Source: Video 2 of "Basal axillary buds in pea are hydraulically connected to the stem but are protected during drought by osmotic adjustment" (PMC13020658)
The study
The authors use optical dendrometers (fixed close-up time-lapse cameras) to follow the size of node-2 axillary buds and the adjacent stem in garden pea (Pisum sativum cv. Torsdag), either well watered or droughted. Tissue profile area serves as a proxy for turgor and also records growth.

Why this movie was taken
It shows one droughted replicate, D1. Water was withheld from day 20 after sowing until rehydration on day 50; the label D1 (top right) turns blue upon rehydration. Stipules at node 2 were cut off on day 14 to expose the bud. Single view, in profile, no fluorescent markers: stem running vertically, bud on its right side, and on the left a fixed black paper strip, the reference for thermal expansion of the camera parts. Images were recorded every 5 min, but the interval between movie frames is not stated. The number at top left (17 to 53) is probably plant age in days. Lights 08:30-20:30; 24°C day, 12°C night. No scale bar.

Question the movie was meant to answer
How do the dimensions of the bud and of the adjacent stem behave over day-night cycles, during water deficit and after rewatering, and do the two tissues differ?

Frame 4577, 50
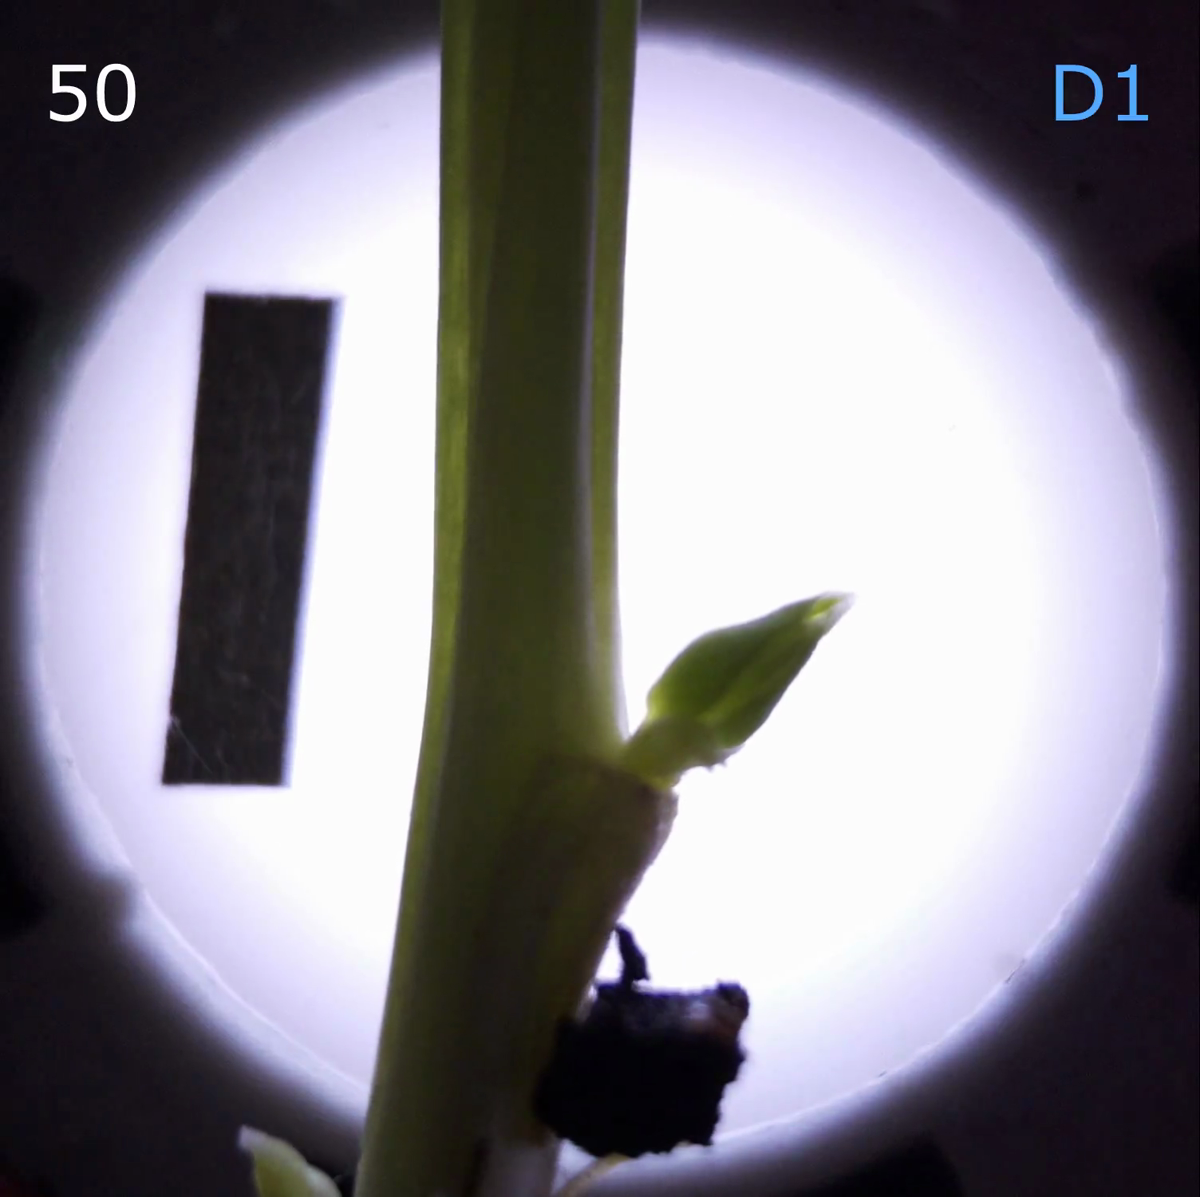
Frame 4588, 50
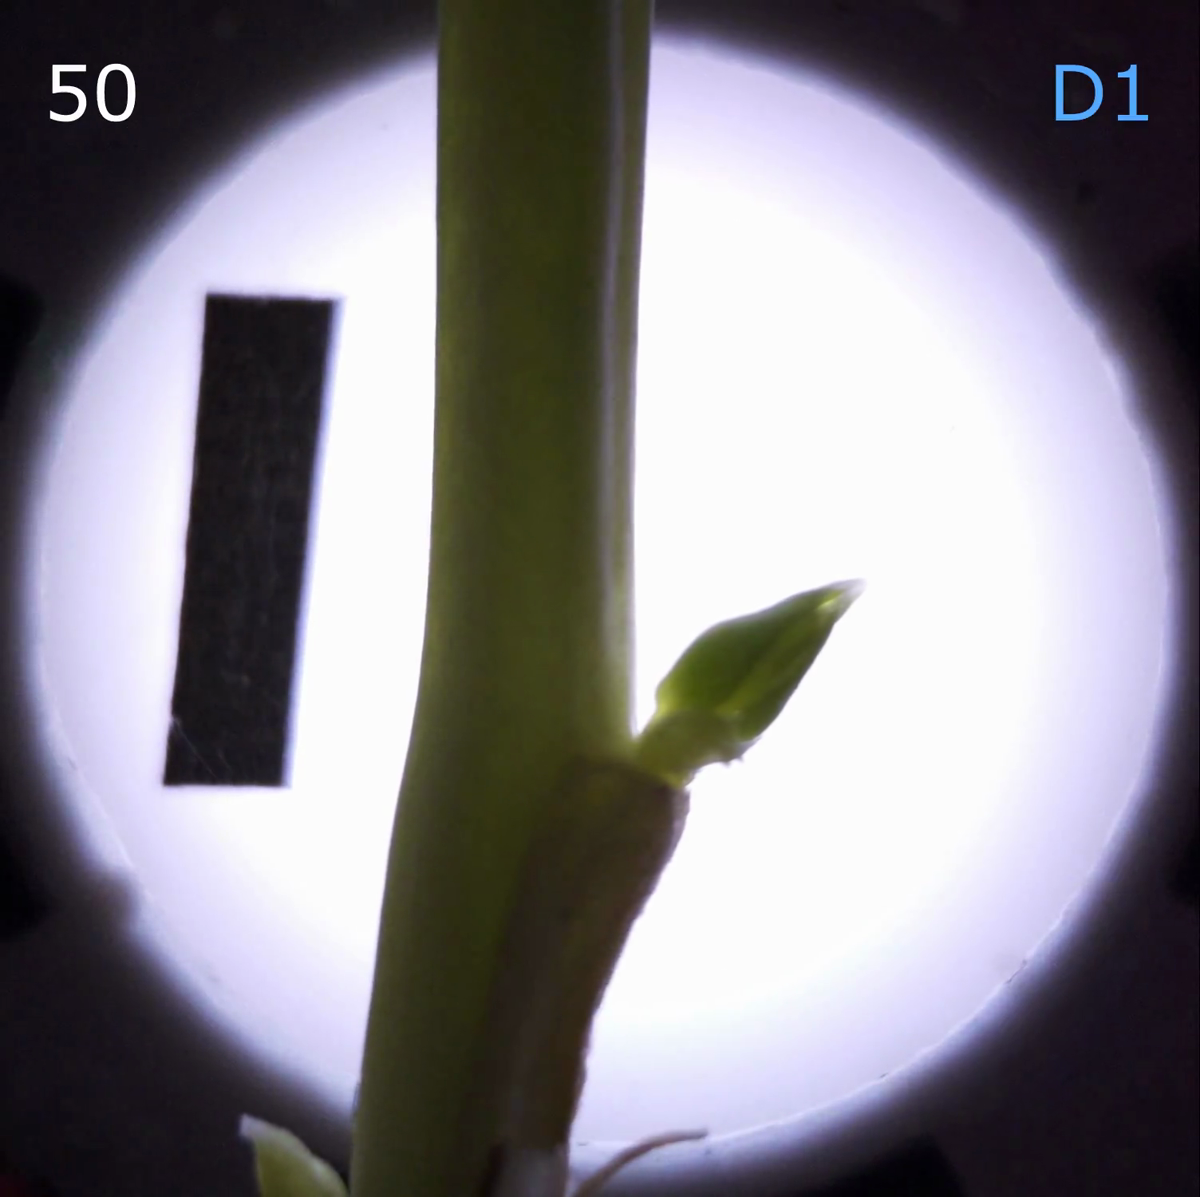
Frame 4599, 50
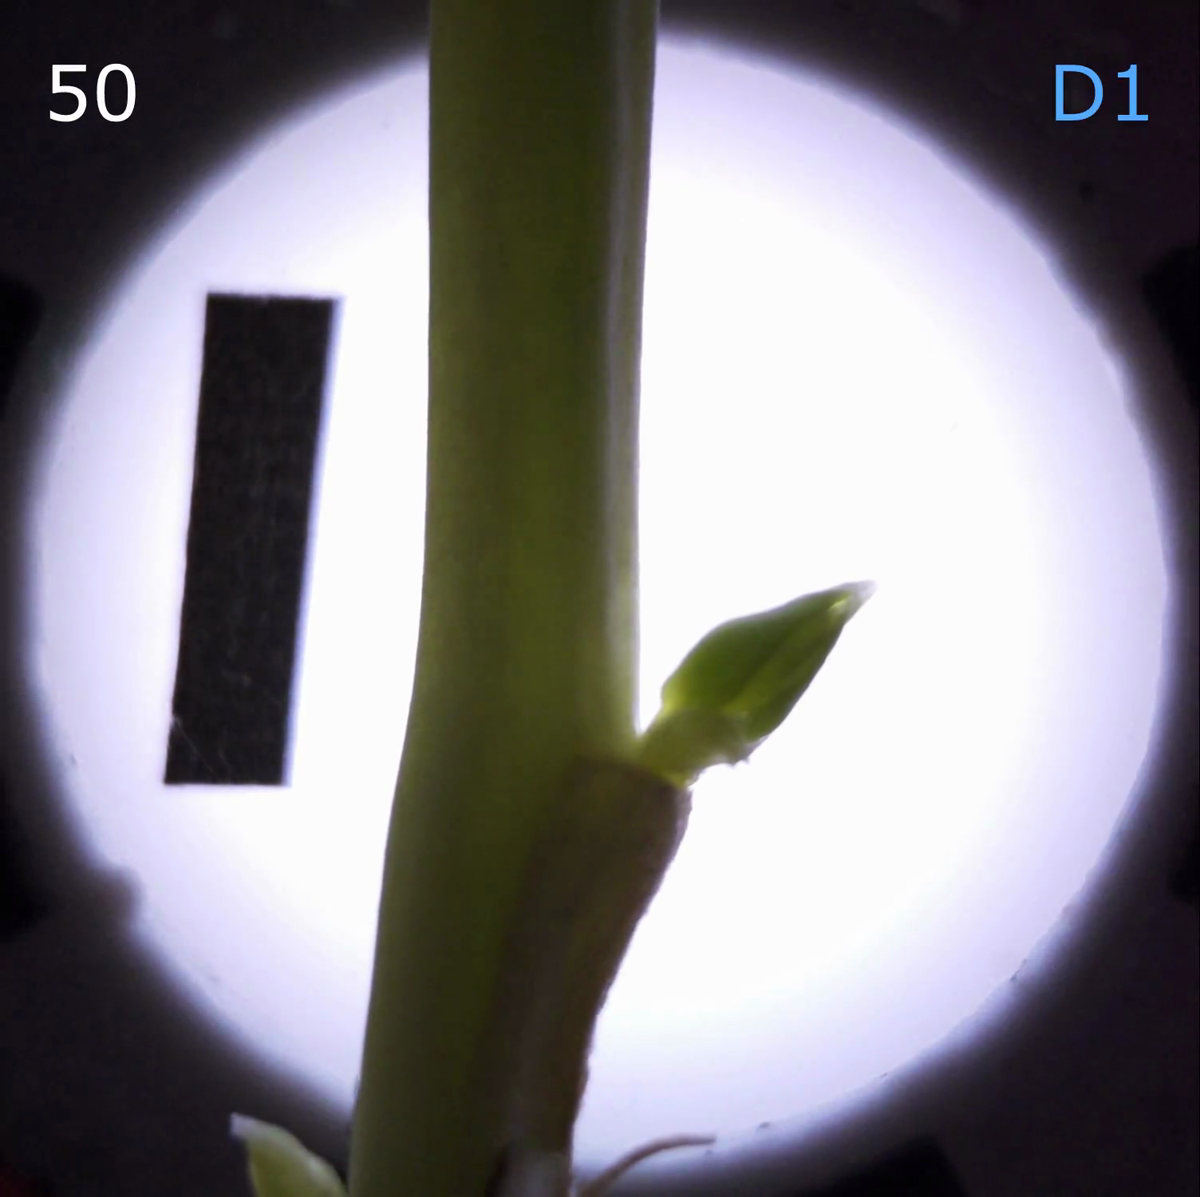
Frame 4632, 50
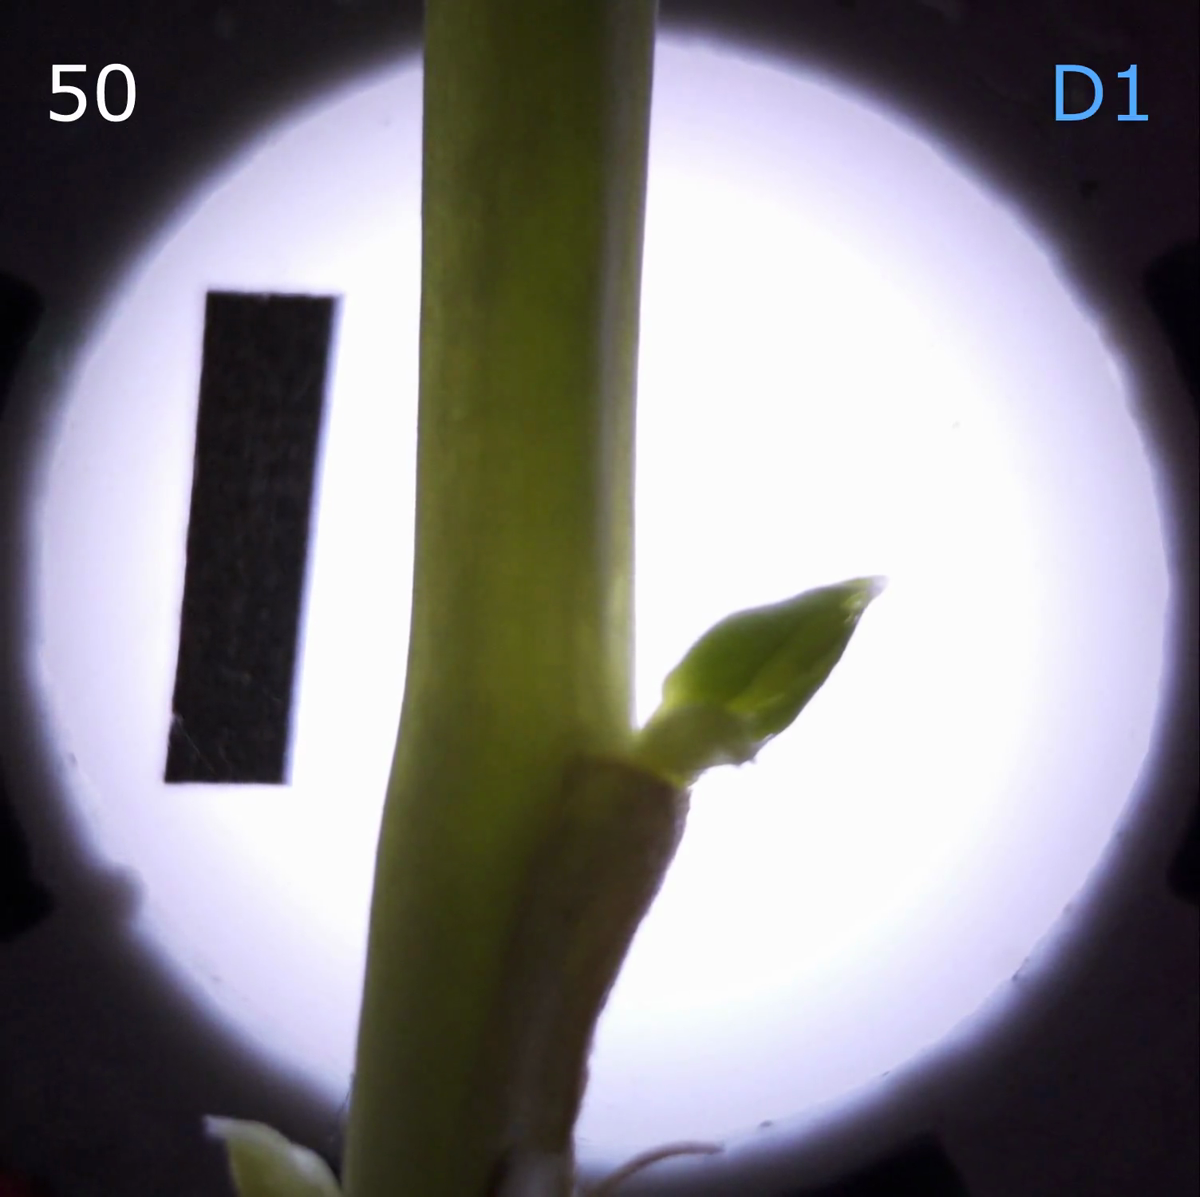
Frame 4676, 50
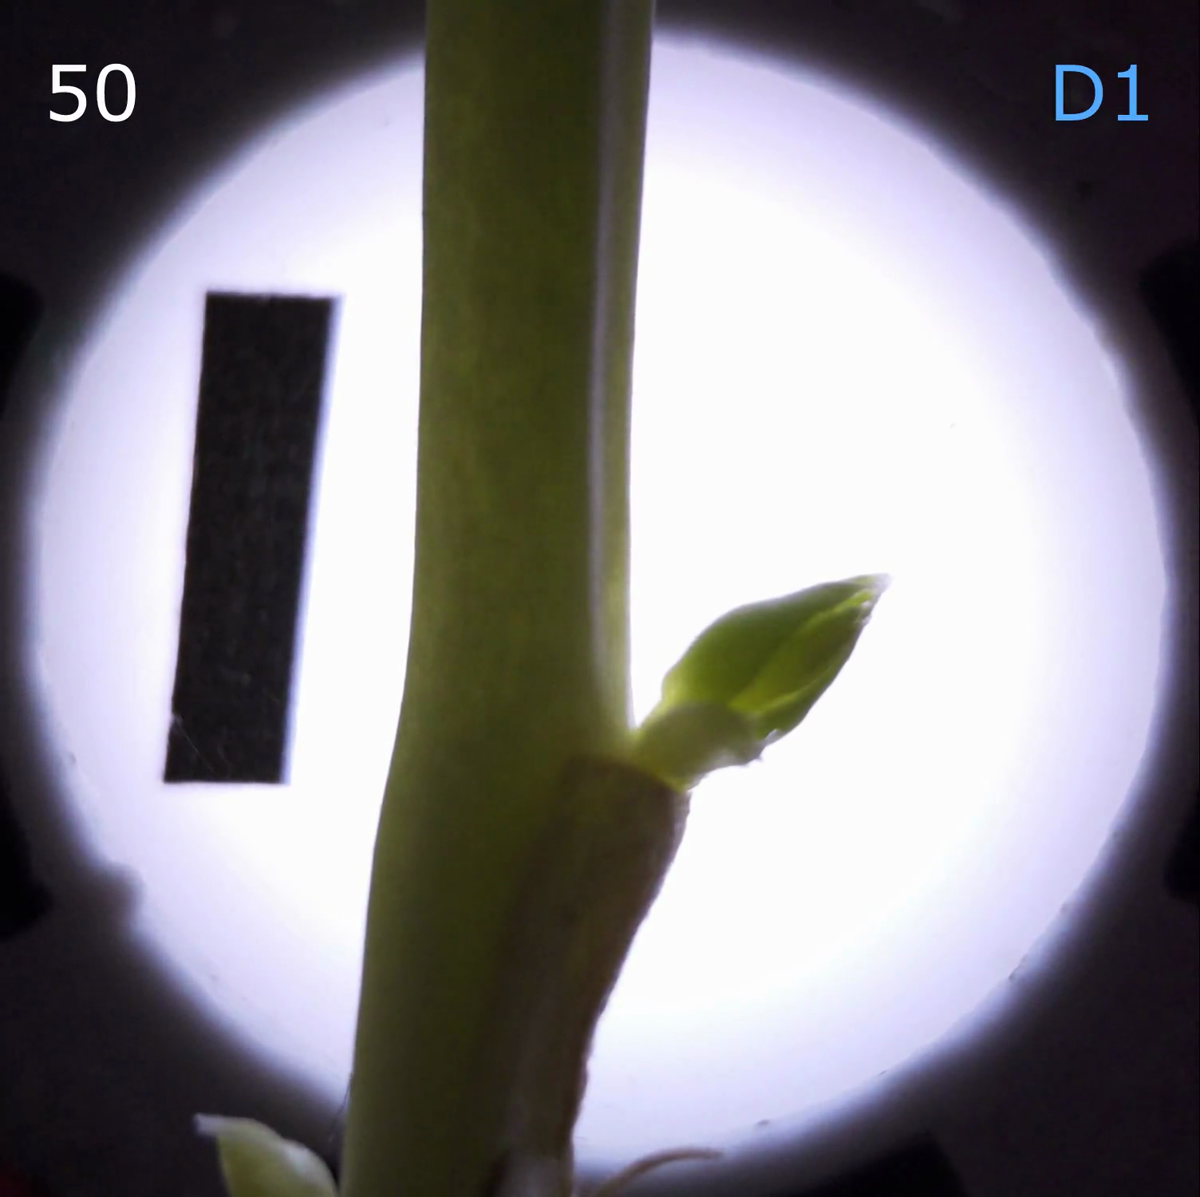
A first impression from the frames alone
Rewatering switches on bud growth within hours and with no visible pause between refilling and growth. Frames: the bud passes its largest earlier size within a few hours of watering and nearly doubles in profile area by day 53, without giving the gain back, while stem filling saturates. Inference: the absence of a plateau between elastic refilling and growth suggests that walls were already loosened or solutes already stored, so water was the final limit. Gene-driven release from apical dominance would be expected to add some lag, although fast hormone or sugar changes are possible. Growth then nearly stops around day 52, as expected if a stored reserve was used up or inhibition returned.

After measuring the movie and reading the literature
Rewatered pea buds start growing within hours
When five pea plants dried for about 30 days were watered again, the small side bud filmed on each passed its largest earlier size within about 7 hours and ended 1.5 to 2.3 times its pre-watering size, while the stem beside it refilled and then shrank again; the source paper already reports this.

The tests that would settle the cause were not available: no droughted plant was left dry through days 50-53, and no walls, hormones or transcripts were measured. What follows is a description plus the paper's osmotic data.

A dormant side bud on a droughted plant can refill like a sponge, grow, or both. In D1 it does both with no visible break at 1.6 h sampling. It passes its largest earlier size about 4 h after watering and reaches 1.99 times its pre-watering area by day 53, without substantial loss. The stem swells 23%, peaks about 12 h after watering, and gives back nearly half. The reference strip is steady; opening bracts add to the area.

All five of five droughted buds outgrow their earlier maximum (final size 1.5 to 2.3 times), four by about 4 h and D5 by 7 h. The one measurable well-watered bud, W4, stays flat. 'No pause' does not generalise: D2 and D3 jump, then slow, and D5's bud waits 4-5 h while its stem fills.

The paper reports this and its cause: immediate outgrowth after rewatering, credited to osmotic adjustment, and plotted in Fig. 1b. Bud osmotic potential fell to -5.63 MPa with xylem at -2.09 MPa, which supports 'solutes already stored'. 'Walls already loosened' is untested.

Two of the reader's arguments weaken. Speed does not exclude gene- or hormone-driven release: pea node-2 buds grow 2 h after decapitation, with BRC1 down by 3 h and cytokinin up by 1 h (PMC10231355). And an exhausted osmotic reserve fits poorly with a bud-xylem gap still near 2.5 MPa after watering (read from Fig. 4b), although those are other plants and the day numbering is inconsistent. Renewed drying fits poorly too: D5's and D4's stems fell back most, yet their buds grew most.

Could day and night pace the growth? Partly. Day 51 is faster than night 1 in four of five plants, and night 2 is slower than day 51 in five of five. Against this, night 1 is not slower than day 50 in D2 and D3 and barely so in D4; only D5 speeds up on day 52 when night and day averages are compared; and D4 and D5 decline from frame 4744, hours before dusk. A limit set by time since watering is about as likely. What stops the growth remains open.

Verdict: real, repeated in five of five, and already the paper's headline. The undiscussed time course is of modest interest. A decisive test is to water matched plants at dawn and at dusk, with a dry group and constant temperature in one set.

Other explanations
(1) Hormone- or sugar-driven release from apical dominance, e.g. after flowering or damage of the main shoot. For: plants had begun flowering; W4 shows arrest with ample water. Against as sole trigger: growth follows watering by hours in 5 of 5. The reader's lag argument fails: PMC10231355 shows node-2 bud growth 2 h after decapitation, BRC1 down by 3 h, cytokinin up by 1 h. About 35% as necessary contributor, 10% as sole trigger.
(2) Pure elastic refilling: below 3%; buds end 1.5-2.2x their largest earlier size and keep it while stems shrink.
(3) Bract unfolding or rotation: visible in D1; but length rises 20-62% and width 25-49%. About 25% for a material share.
(4) Day/night pacing of growth and slow-down (about 30%). For: day 51 faster than night 1 in 4 of 5; night 2 slower than day 51 in 5 of 5. Against: night 1 is not slower than day 50 in D2 (1.00 v 0.92) or D3 (1.27 v 1.11) and barely in D4 (1.97 v 2.10); day 52 is faster than night 2 in only 1 of 5 (D5); D4 and D5 rates peak near frame 4744 and fall well before dusk; D2 and D3 gain slightly on night 3.
(5) Elapsed time since watering, shared by all plants (about 30%): wall, cell-supply or solute limits. Solute exhaustion alone is disfavoured by the osmotic gap.
(6) Renewed water shortage (about 25%). For: stems shrink again in 5 of 5. Against: stems fall back most in D5 (about 12 points) and D4 (about 12), yet those buds grow most.
(7) Drift or threshold artefact: excluded by strip and visual checks.

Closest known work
PMC13020658 (opened): same plants, same result, same main explanation. Left over: only the hourly time course after watering (two-step rise in D2 and D3, late start in D5, synchronous slow-down), plotted in Fig. 1b but undiscussed. PMC10231355 (opened in passages): node-2 pea bud growth 2 h after decapitation with BRC1, cytokinin and sugar changes in 1-4 h; same bud, different trigger. PMC3573902 and PMC7258941 (listed, not opened): diel leaf growth; light, temperature and water effects on hypocotyl growth. Searches for 'stored growth' after rewatering found no direct open paper; classical maize-leaf work is a recalled lead, unchecked.

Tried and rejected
First stem-period script returned no output; rerun on two movies. First W4 segmentation merged with the bright-field rim and was replaced by a fixed strip. view_frames could not open W4, already decoded in the sandbox; it was read by script. Rejected: drift, soil splash, pure refilling, and 'no lag therefore no hormone step'. Weakened on rechecking: day/night pacing, because the first night and day 52 do not follow it in most plants; an earlier draft put it at 70%. Corrected: the stem falling back most is D5's, then D4's. Not done: separating bract opening from growth, sampling finer than 1.6 h, W3 and W5, GitHub data.

